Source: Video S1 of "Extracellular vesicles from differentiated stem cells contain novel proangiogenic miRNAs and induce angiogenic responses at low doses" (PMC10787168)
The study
The authors differentiate human embryonic stem cells into an endothelial cell product over 8 days, collect extracellular vesicles (EVs) from the culture medium by ultrafiltration and size exclusion chromatography, and test their effects on cultured human endothelial cells and their small RNA cargo.

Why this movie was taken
It is part of the basic characterisation of the isolated particles by nanoparticle tracking analysis. The sample is a cell-free suspension from the day 8 culture (probably line H9; line RC11 was also used), diluted 10-40 times in filtered PBS with penicillin/streptomycin to 2 × 10^8 to 1 × 10^9 particles/mL, in a NanoSight LM10. Single greyscale panel, 640 × 480 pixels. No fluorescent label is mentioned; in this method particles are seen by the laser light they scatter, and software follows their motion to estimate size. Captures were 60 s long, five replicates per sample; this file is probably one capture. No clock or scale bar; frame interval not stated.

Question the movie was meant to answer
Are particles present in the preparation, and how do they look and move in suspension?

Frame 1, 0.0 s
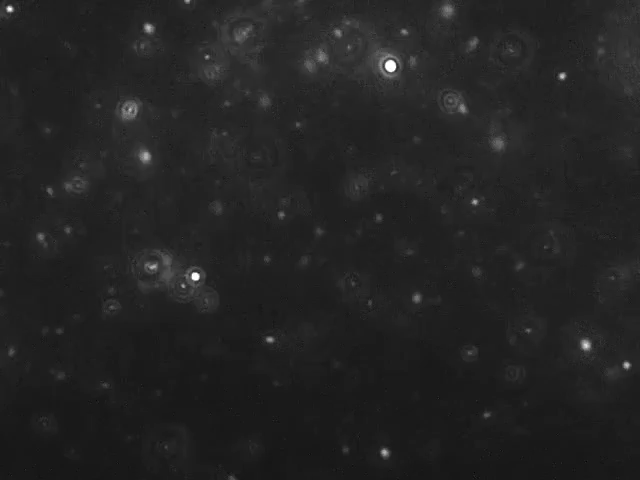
The system is a cell-free suspension of particles isolated from medium conditioned by human embryonic stem cells on day 8 of endothelial differentiation. Extracellular vesicles, the intended product, are membrane-bound sacs that cells generally release either by fusing multivesicular bodies with the plasma membrane or by budding from the cell surface, and they can carry proteins and small RNAs to recipient cells. Nothing here is metabolically driven: once in PBS, vesicles should move only by collisions with water molecules, plus any bulk flow. Smaller particles diffuse faster, so tracking their random steps gives a hydrodynamic diameter.

At this moment the preparation clearly contains particles, with dozens of mostly separate scatterers dispersed through the fluid and no extensive clumping. Their scattering varies widely, from barely visible points to a few saturated ones. Because scattering rises very steeply with size for particles this small, the population is probably heterogeneous, the brightest being larger vesicles, aggregates or denser contaminants. The ringed halos mostly reflect depth out of focus, so they do not show vesicle size or membrane structure. Close neighbours may be attached or merely overlapping in depth. Without a label, scatter alone cannot separate vesicles from lipoproteins or protein aggregates, and a single frame cannot yet show motion.

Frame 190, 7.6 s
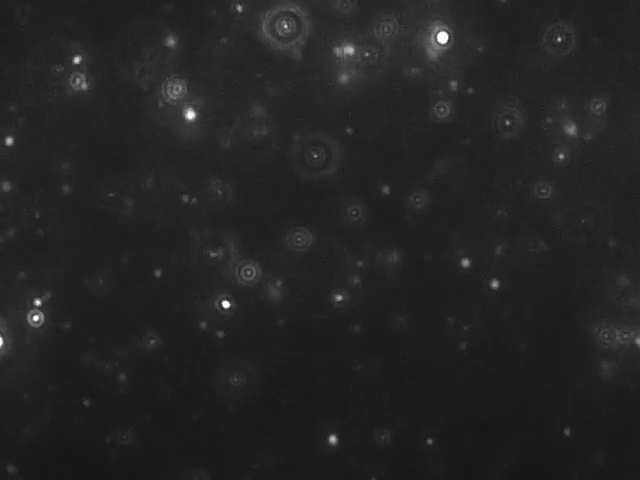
The particles are diffusing, with a slow shared drift superimposed throughout. Over a few seconds most of those that can be followed shift rightward, suggesting slow flow in the chamber, yet within any one second about a third step the other way. The brightest wanders up and across, a bright one near the bottom heads the opposite way, and another reverses course. Such individual, turning paths fit thermal buffeting by water rather than propulsion or streaming alone.

One particle left of centre flickers almost in place, going from bright to nearly dark and back within 0.1–0.3 s while its spot stays compact. That is probably too quick for diffusion through focus and the laser sheet, so it is more likely an irregular particle turning, and it is not growth or rupture. Other particles enter from the left edge.

The bright particle in the tight group on the left ends up clear of its former neighbours, which argues that they were overlapping in depth rather than joined. No clear clumping develops. This motion confirms mobile, suspended particles, but does not establish that they are vesicles; without a scale, their sizes cannot be read here.

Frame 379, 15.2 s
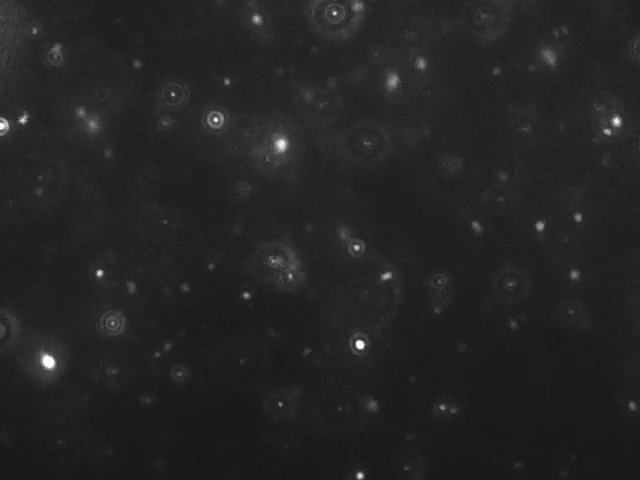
Diffusion continues while the common rightward flow keeps carrying the suspension along at a steady pace. The bright particle left of centre travels about a fifth of the field, while the large haloed one at the top moves much less. Individual paths still diverge: the brightest particle climbs out through the top edge, and another that entered at the left edge moves inward, turns back and advances again. Such reversals fit Brownian steps added to slow, possibly convective, flow. Sizing must remove this shared motion, or particles would seem to diffuse faster and be read as too small.

Meeting does not mean sticking: the particle entering from the left overlaps a ringed neighbour around 8.8 s, then they separate. Two haloed particles near the centre now overlap, but contact cannot be judged in projection. The flickering particle seen earlier goes on switching between dim and bright several times a second, and is bright again now. Its dim phases look hazier after about 13 s, so it is probably still turning while also moving slightly out of focus. The preparation remains dispersed, though its vesicle identity is still untested.

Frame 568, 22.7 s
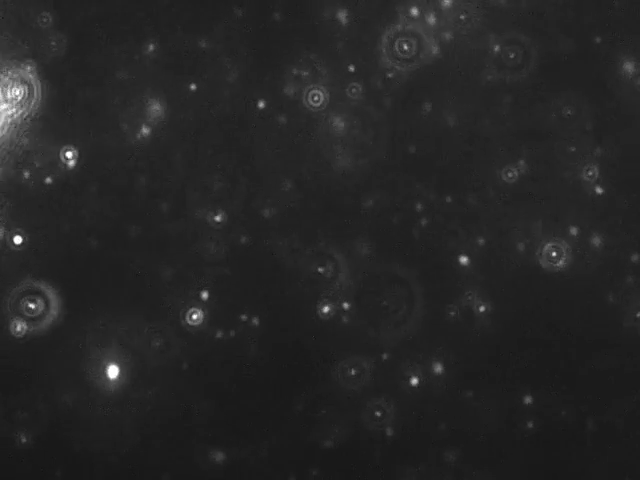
The suspension keeps diffusing within a slow rightward flow. The brightest particle, the large haloed one at the top and the ringed one at upper left each advance roughly a tenth of the field, so strong scatterers at different positions share this transport. The bright particle below centre instead steps back before moving forward, as expected when Brownian displacements add to drift.

The flow also brings in a ringed, out-of-focus particle at the left edge after about 20 s. At 22.7 s a sudden fringed glare spreads over it, centred at or just beyond the edge rather than on the ringed particle itself. A second, much stronger scatterer, perhaps an aggregate or contaminant, probably lies just outside, and its glare could hide small particles nearby. Conversely, the flickering particle left of centre fades to haze from about 17 s, more likely by leaving focus or the laser sheet than by rupturing.

The upper-left ringed particle and a small neighbour overlap from about 20 s while their relative orientation changes, then stand clearly apart around 22.0–22.5 s before meeting again. That favours repeated overlap or brief encounters over a doublet.

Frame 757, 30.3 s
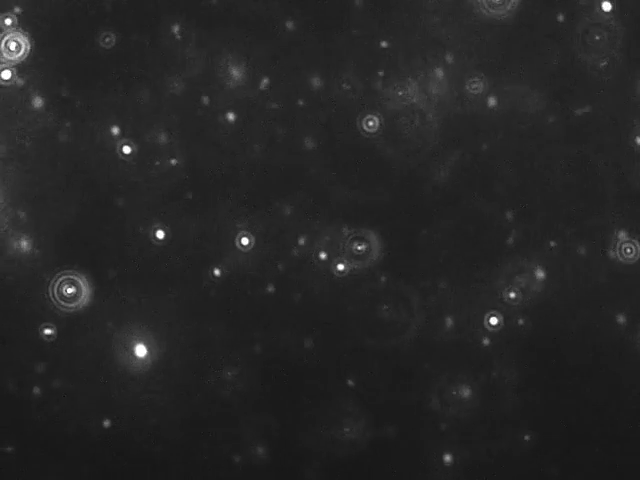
A very strong scatterer at the left edge now glints on and off, and it probably explains the fringed glare seen earlier. It saturates briefly around 25.0, 26.1, 26.8, 27.4, 28.9 and 29.7 s, falling within a frame or two to a faint spot that persists and moves inward with the drift. The spot's persistence means the object neither leaves nor breaks up; an irregular aggregate or contaminant turning in the laser light would do this. Its flashes can briefly interfere with counting small particles, and a separate ringed particle above it is partly covered by them.

The particles keep riding the rightward flow while taking individual steps: a bright one entering at the left edge crosses about a fifth of the field, whereas the brightest, lower left, first steps backward and gains only about a third as much. Random steps added to one common drift could produce this contrast, so a single displacement cannot rank their sizes. The large haloed particle at the top drifts to the upper edge and is nearly gone.

Two close pairs on the left come apart by about 26 s, favouring overlap or transient encounter over stable attachment. Still no clumping develops.

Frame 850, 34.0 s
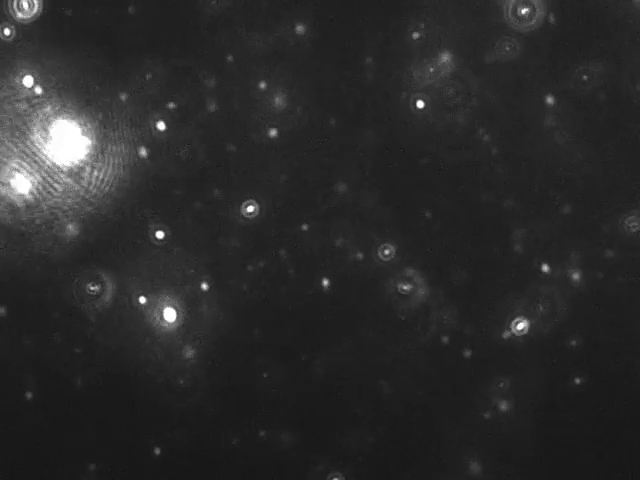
The strong glinting scatterer now moves in from the left, and it is probably turning irregularly. It flares around 30.5, 31.1, 31.5, 32.8 and 34.0 s, and between flares shrinks to a faint spot that advances rightward and drifts downward. The size of each blaze reflects saturation, not the body of the object. A second bright region enters below it after about 31 s and flickers on its own schedule, at its strongest near 32.6 s while the upper one is dim. Brightness changes this quick, almost in place, fit irregular aggregates or contaminants glinting as they rotate better than a vesicle rupturing and reforming.

The rest keeps diffusing around a common rightward drift. A small particle at lower left travels about a seventh of the field, passing the large ringed one without sticking and ending beside the brightest, while a bright neighbour above them jitters with almost no net displacement. Random steps, which are larger for smaller particles, could explain this contrast. The haloed particle nearly lost at the top drifts back into view. No clumps form among the separate particles.

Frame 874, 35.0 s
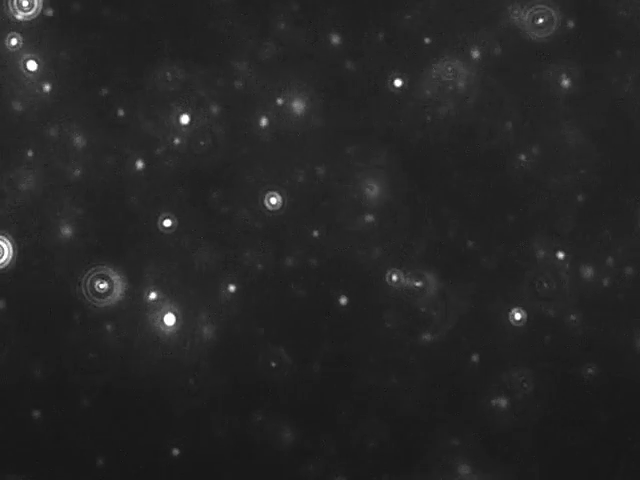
The strong scatterer keeps flashing, too fast and irregularly for a regular tumble. It is bright until about 34.3 s, dark by 34.5 s, bright again at 34.8 s and dark at 35.0 s, returning at almost the same place. An irregular aggregate would do this, because light scattered from its parts interferes and small rotations can switch the glint. The second bright region fades to haze and is nearly gone, so the two regions vary separately and may be different objects. When the glare drops, faint particles become detectable around it.

The large ringed particle at lower left also brightens and dims repeatedly, with little displacement, probably reorienting too; it may be non-spherical. The other particles still diffuse: a central one steps right while a bright one above steps back left. A haloed pair right of centre now overlaps, but attachment is not shown.

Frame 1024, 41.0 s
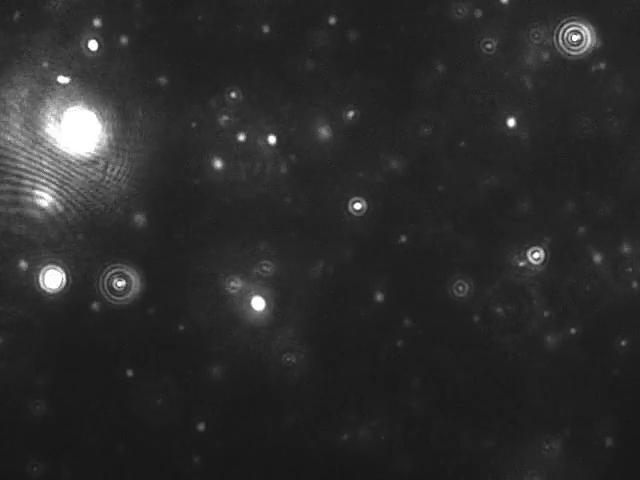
The large object is still glinting on and off, bright at 37.0 s, dark at 38.0 s and strongest at 41.0 s, so it was never lost or broken up. It makes almost no net advance. The hazy spot below brightens and dims on its own, repeatedly between 38 and 40.9 s while the upper region is dark, and their spacing changes. This points towards two scatterers turning separately, though one irregular aggregate is not excluded. The fringes spreading over this region at 41.0 s, when both are lit, are probably interference of their scattered laser light, and they hide small particles there.

The brightest particle wanders until about 38 s, then runs rightward several times faster than the common drift, while the large ringed particle to its left moves much less; random steps probably add to transport here. Its smaller neighbour changes orientation around it and follows, but lags clear by 41.0 s, arguing against firm attachment. A ringed particle enters from the left edge, and its rings close into a compact disc, most likely because it moves toward focus, not because it shrinks.

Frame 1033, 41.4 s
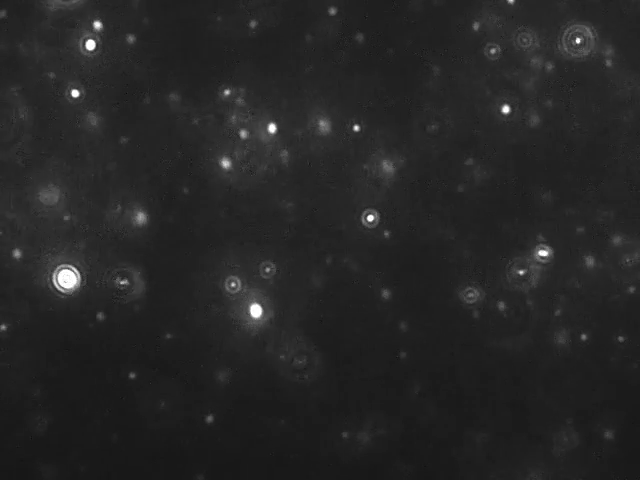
The two bright regions of the large object now glint out of step. The upper one weakens at 41.1 s and is dark by 41.2 s, just as the lower one flares; by 41.4 s only a faint disc remains below. Their shared flare at 41.0 s was therefore not a fixed coupling. Separate objects would explain this, but so would parts of one irregular aggregate rotating through different angles. The broad fringes fade as soon as the upper region dims, supporting interference between their scattered light, and faint particles then become detectable there.

The ringed particle beside the brightest one at lower left also dims sharply almost in place, through reorientation or a change in depth. A diffuse glow at the bottom edge comes and goes within about 0.3 s, probably from another strong scatterer outside the field.

Ordinary particles keep taking small, divergent Brownian steps. The central one looks elongated at 41.1 s and round afterwards, more likely blurred by motion than a doublet.

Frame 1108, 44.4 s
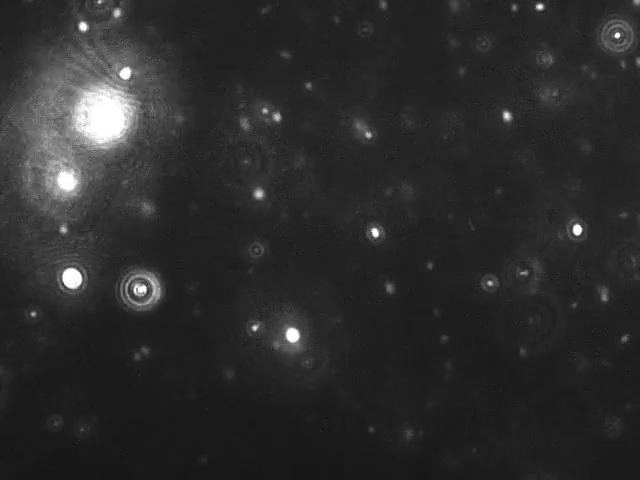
The large object's two bright regions keep scattering independently. The lower one brightens and fades many times from 41.5 to 44.2 s, while the upper stays dim apart from a single brief flare at 42.8 s, when the lower is weak; then both blaze together at 44.4 s. The upper region returning near its earlier place again argues against rupture, but one rotating aggregate and two separate objects both remain possible.

The ringed particle at lower left brightens and dims several times, as at 42.4 and 44.4 s. Its rings keep roughly the same diameter, so reorientation of a non-spherical particle now seems likelier than a change in depth. A glow at the bottom edge flickers for about 2 s, probably from another strong scatterer outside the field.

Elsewhere, diffusion competes with the common rightward drift: two bright neighbours at upper left move in opposite vertical directions, which shared flow alone cannot explain. The overlapping haloed pair at right separates as one member moves off and the other stays nearly put, arguing against firm attachment.

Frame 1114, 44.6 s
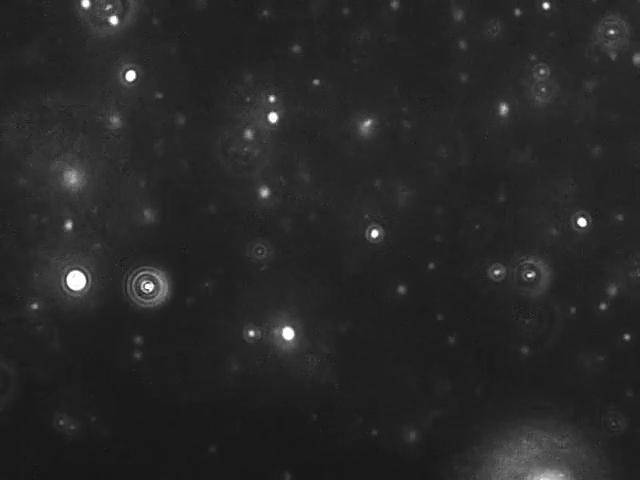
The large object's two bright regions switch off one after the other within about 0.2 s. The upper one collapses first to a faint spot while the lower flares, and by 44.6 s the lower is also only haze near the same place. This favours glints from slowly displaced, reorienting scatterers over bulk movement out of the laser sheet, but still does not decide between one aggregate and two objects. The faint spot left above may be the object's dark phase or a small particle unmasked as the glare falls.

A strong glow rises at the bottom edge, toward the right, probably from another large scatterer just outside the field.

Over so short a time, Brownian steps outweigh the shared drift: bright particles right of centre shift in different directions, and two at the top left move oppositely. Drift grows in proportion to time, diffusive displacement only with its square root, so the common flow shows mainly over seconds. The large ringed particle keeps its ring diameter.

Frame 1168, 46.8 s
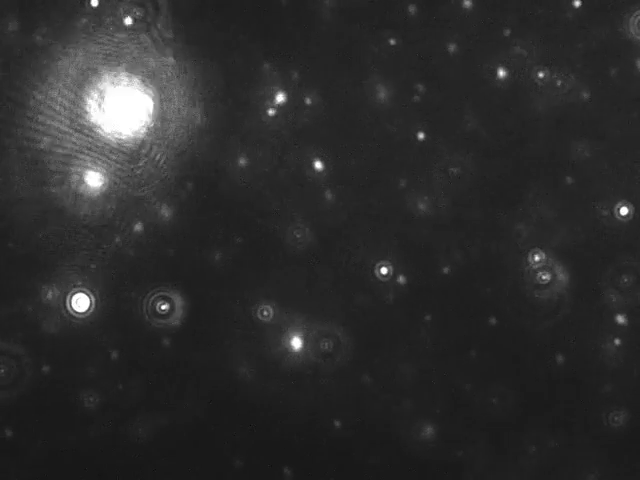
The large object's two bright regions again scatter out of step. The lower one is bright again within 0.1–0.2 s of fading and then flickers strongly, peaking at 44.8, 45.4, 45.8 and 46.4 s with dimmer moments between. The upper glints weakly around 45.0 s and flares at 45.9 s just as the lower dims. At 46.8 s the upper blazes while the lower is only moderately lit. The upper flares arise on a faint spot visible beforehand, so the spot left at 44.6 s was probably this scatterer's dim phase. Reorientation still explains this better than rupture, with one aggregate or two objects both possible. The flare at 46.8 s hides a ringed particle beside it, which would now be missed in counting though it has probably not left.

A glow at the bottom edge switches on and off in place, suggesting another large, glinting scatterer just outside the field.

Brownian steps still compete with drift: the brightest particle and the central ringed one move down, a small one between them moves up, and one near the right edge moves rightward. The smaller member of the haloed pair at right closes in and overlaps its neighbour, but attachment is unproven.

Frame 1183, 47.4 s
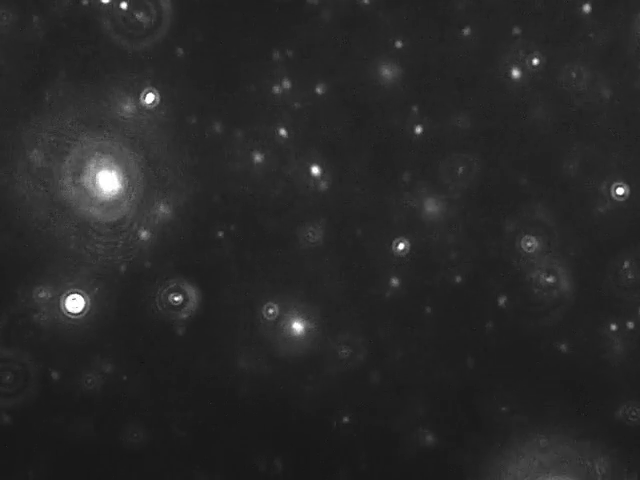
The large object's two bright regions trade brightness again: the upper collapses between 46.9 and 47.0 s, leaving faint haze near the same place, while the lower strengthens to a peak near 47.3 s. Reorientation of irregular scatterers still explains this better than rupture. Strong fringes at 47.3 s, with the upper region almost dark, weaken my earlier idea that both regions must be bright; light from parts of one scatterer may interfere, though the dim region could contribute.

The falling glare reveals the ringed particle by 46.9 s, confirming that it was masked rather than gone. The glow at the bottom edge also flashes on and off within fractions of a second, like another glinting aggregate or contaminant.

Diffusion meanwhile separates close neighbours: the haloed pair at right moves apart, and the central ringed particle climbs away from its small companion. Both argue against firm attachment. The brightest particle steps left as its ringed neighbour steps right, so random displacement outweighs shared drift here.

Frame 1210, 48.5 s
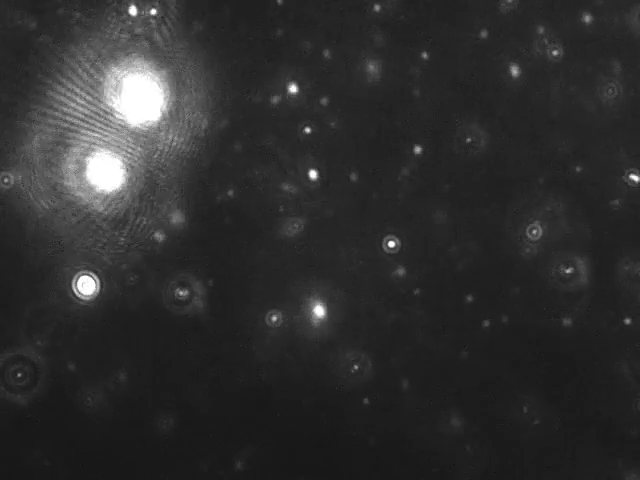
The large object's two scattering regions stay in step only briefly. The upper one flashes at 47.5 s and is dark by 47.7 s, when the lower also fades. The lower recovers by 47.8 s as the upper glints weakly, then stays lit while the upper is dark, and both blaze at 48.5 s. Reorientation still explains this better than rupture. Straight, parallel fringes cross the gap only during that joint blaze, as expected for laser light from two strong scatterers. The weaker arcs with the lower alone lit fit interference within one irregular scatterer, but neither shows whether the regions are attached.

The upper region lies left of the neighbouring ringed particle at first, but a faint spot appears on its other side by 48.3 s and the flare then covers both. They apparently pass in projection without lasting attachment.

Ordinary particles still show drift plus diffusion: a ringed one enters from the left, and another reaches the right edge. The brightest climbs steadily, while the bright central particle and its small ringed companion move farther apart, so this encounter did not become clumping.

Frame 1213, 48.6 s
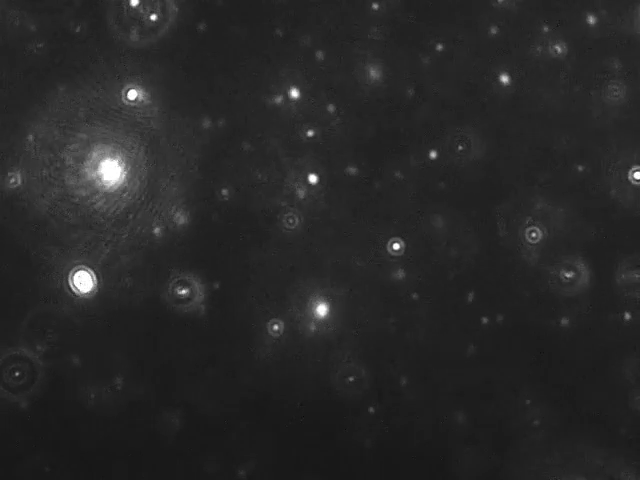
The large object's upper region stops glinting within about 0.1 s, collapsing from a blaze to slight haze, while the lower region dims but stays lit. So fast a loss almost in place again fits reorientation of an irregular scatterer better than rupture or drift out of the laser sheet. The straight fringes between the regions nearly vanish with the upper flare, supporting interference between their light, but attachment remains unresolved.

The ringed particle reappears where the flare had covered it, so it was masked, not lost. The remaining haze lies just to its right, consistent with the upper scatterer having passed it in projection, though brief association is not excluded. A broad, out-of-focus ring around two small particles at the top edge, and faint points right of the object, also become detectable as the glare falls. Particle counts here therefore depend partly on glare.

Ordinary particles take divergent Brownian steps: two at upper right move rightward while a brighter one between them and the right edge steps left and down.

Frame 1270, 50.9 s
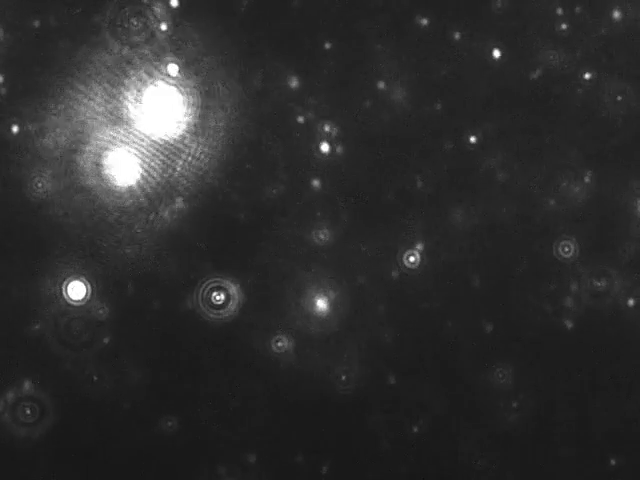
The large object's two scattering regions move relative to each other, so they are probably two separate objects rather than one rigid aggregate. Between 49.3 and 50.9 s the upper region shifts down and right while the lower moves much less, so the gap closes by about a fifth and its angle changes. Since about 32 s that gap has wandered between roughly 8 and 16% of the field width, with each region's steps nearly independent of the other's. Rotation of one body in depth would hardly give that, because a body spanning such a gap should diffuse far more slowly than either region does. The lower shrinks to a small core around 49.6–49.8 s, blazes at 50.0 and 50.2 s and dims between, again fitting reorientation rather than rupture.

At the bottom edge, a bright core briefly appears at 50.5 s, strengthening the case that another large, glinting scatterer caused the earlier glows.

The two small particles at the top drift right, out of the broad ring, which shifts slightly left: they merely overlapped in depth. The brightest particle wanders left and partly returns while its ringed neighbour advances right, its rings becoming clearer and more concentric, probably through movement in depth. A central bright particle now overlaps a small companion, but attachment is unproven.

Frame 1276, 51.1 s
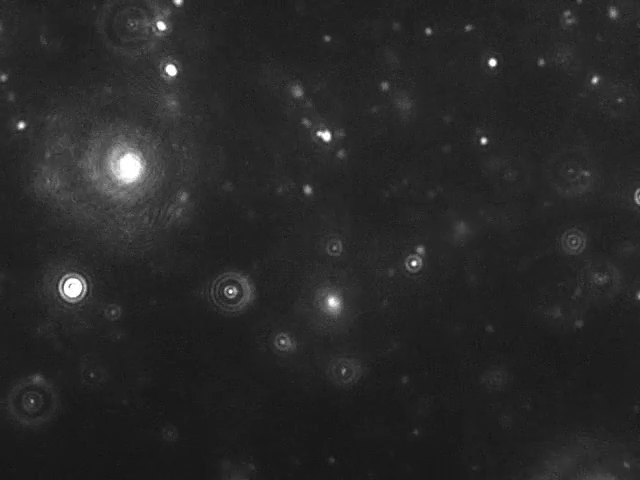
The large object's upper scatterer loses its glint again, in two steps within about 0.2 s: it shrinks to a smaller bright core, then to faint haze almost in place. The lower one first strengthens slightly, then weakens but stays lit. Independent reorientation still explains this better than rupture. The straight fringes vanish with the upper glint, leaving mainly circular ones around the lower, which supports interference between the two scatterers.

The large ringed particle beside the brightest one nearly disappears midway, then recovers with similar ring spacing while stepping right. So rapid a recovery favours reorientation of a non-spherical particle over an excursion in depth. A broad glow also returns at the bottom edge, toward the right, probably from another scatterer just outside the field.

Brownian steps remain divergent: the brightest particle moves slightly left as the hazy central one moves right. A bright central particle and a small companion now nearly merge in projection, but a few frames cannot show sticking.

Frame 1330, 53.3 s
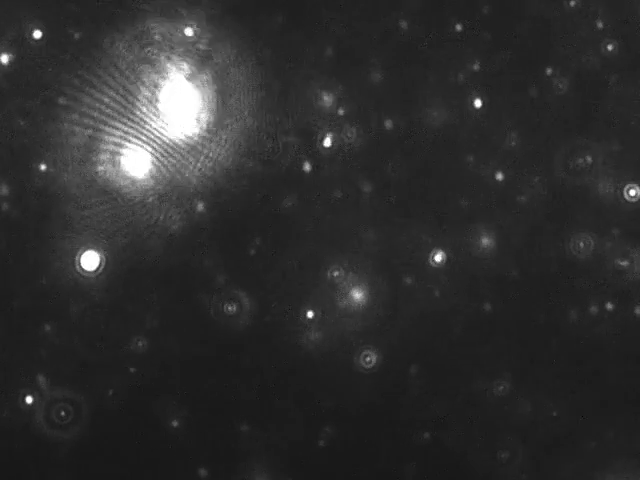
The large object's two scatterers keep glinting independently. The lower one blazes at 51.3 s, fades almost to haze by 52.0 s, blazes again at 52.2–52.3 s and shrinks to a small core at 52.5–52.6 s. The upper is dim for most of this, glinting at 52.3 and 52.8 s, and both blaze at 53.3 s. Both stay near their earlier places, so reorientation still fits better than rupture. Fringes also form with the upper one almost dark at 52.2 s, reaching a hazy patch at lower right, perhaps a third, weaker scatterer. The final flare hides a bright particle and a broad ring seen at 52.9 s, so both were probably masked rather than lost.

Drift continues, bringing particles in from the left edge, while the brightest particle climbs mainly in the first second and then nearly stalls. A ringed particle near the centre becomes a compact point as it moves up and right, probably by diffusing into focus. The nearly merged central pair remains unresolved as one spot, elongated by the end: a possible doublet, but overlap is not excluded.

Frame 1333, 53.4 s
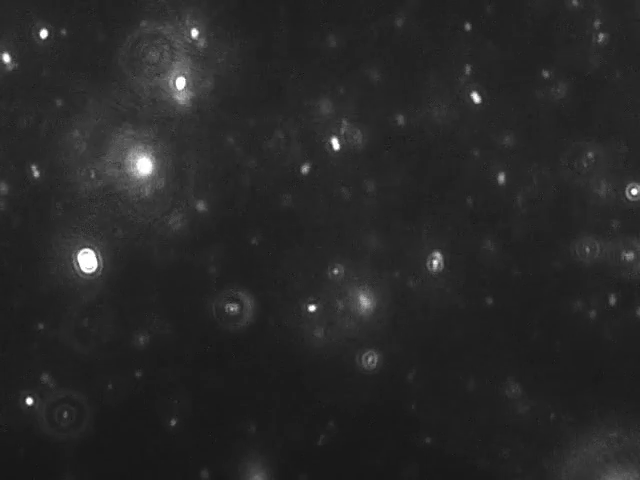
The upper scatterer of the large object goes dark again within about 0.1 s, collapsing from a blaze to haze, while the lower dims but stays lit with only a slight shift. Such quick, unequal loss still fits reorientation of irregular scatterers better than rupture. The straight fringes vanish with the joint blaze. A compact bright particle and the broad ring return from under the glare, supporting the view that both were masked; the haze just below that particle is probably the upper scatterer's dim phase.

A diffuse glow rises at the bottom right corner, probably from another strong scatterer outside the field.

Ordinary particles still take divergent steps: one at the far left moves left while one above it moves right. Several, though not all, look stretched in a similar near-vertical direction, suggesting blur from motion during exposure or blended frames. The central pair's elongation, which I offered as a possible doublet, is therefore weaker evidence for attachment.

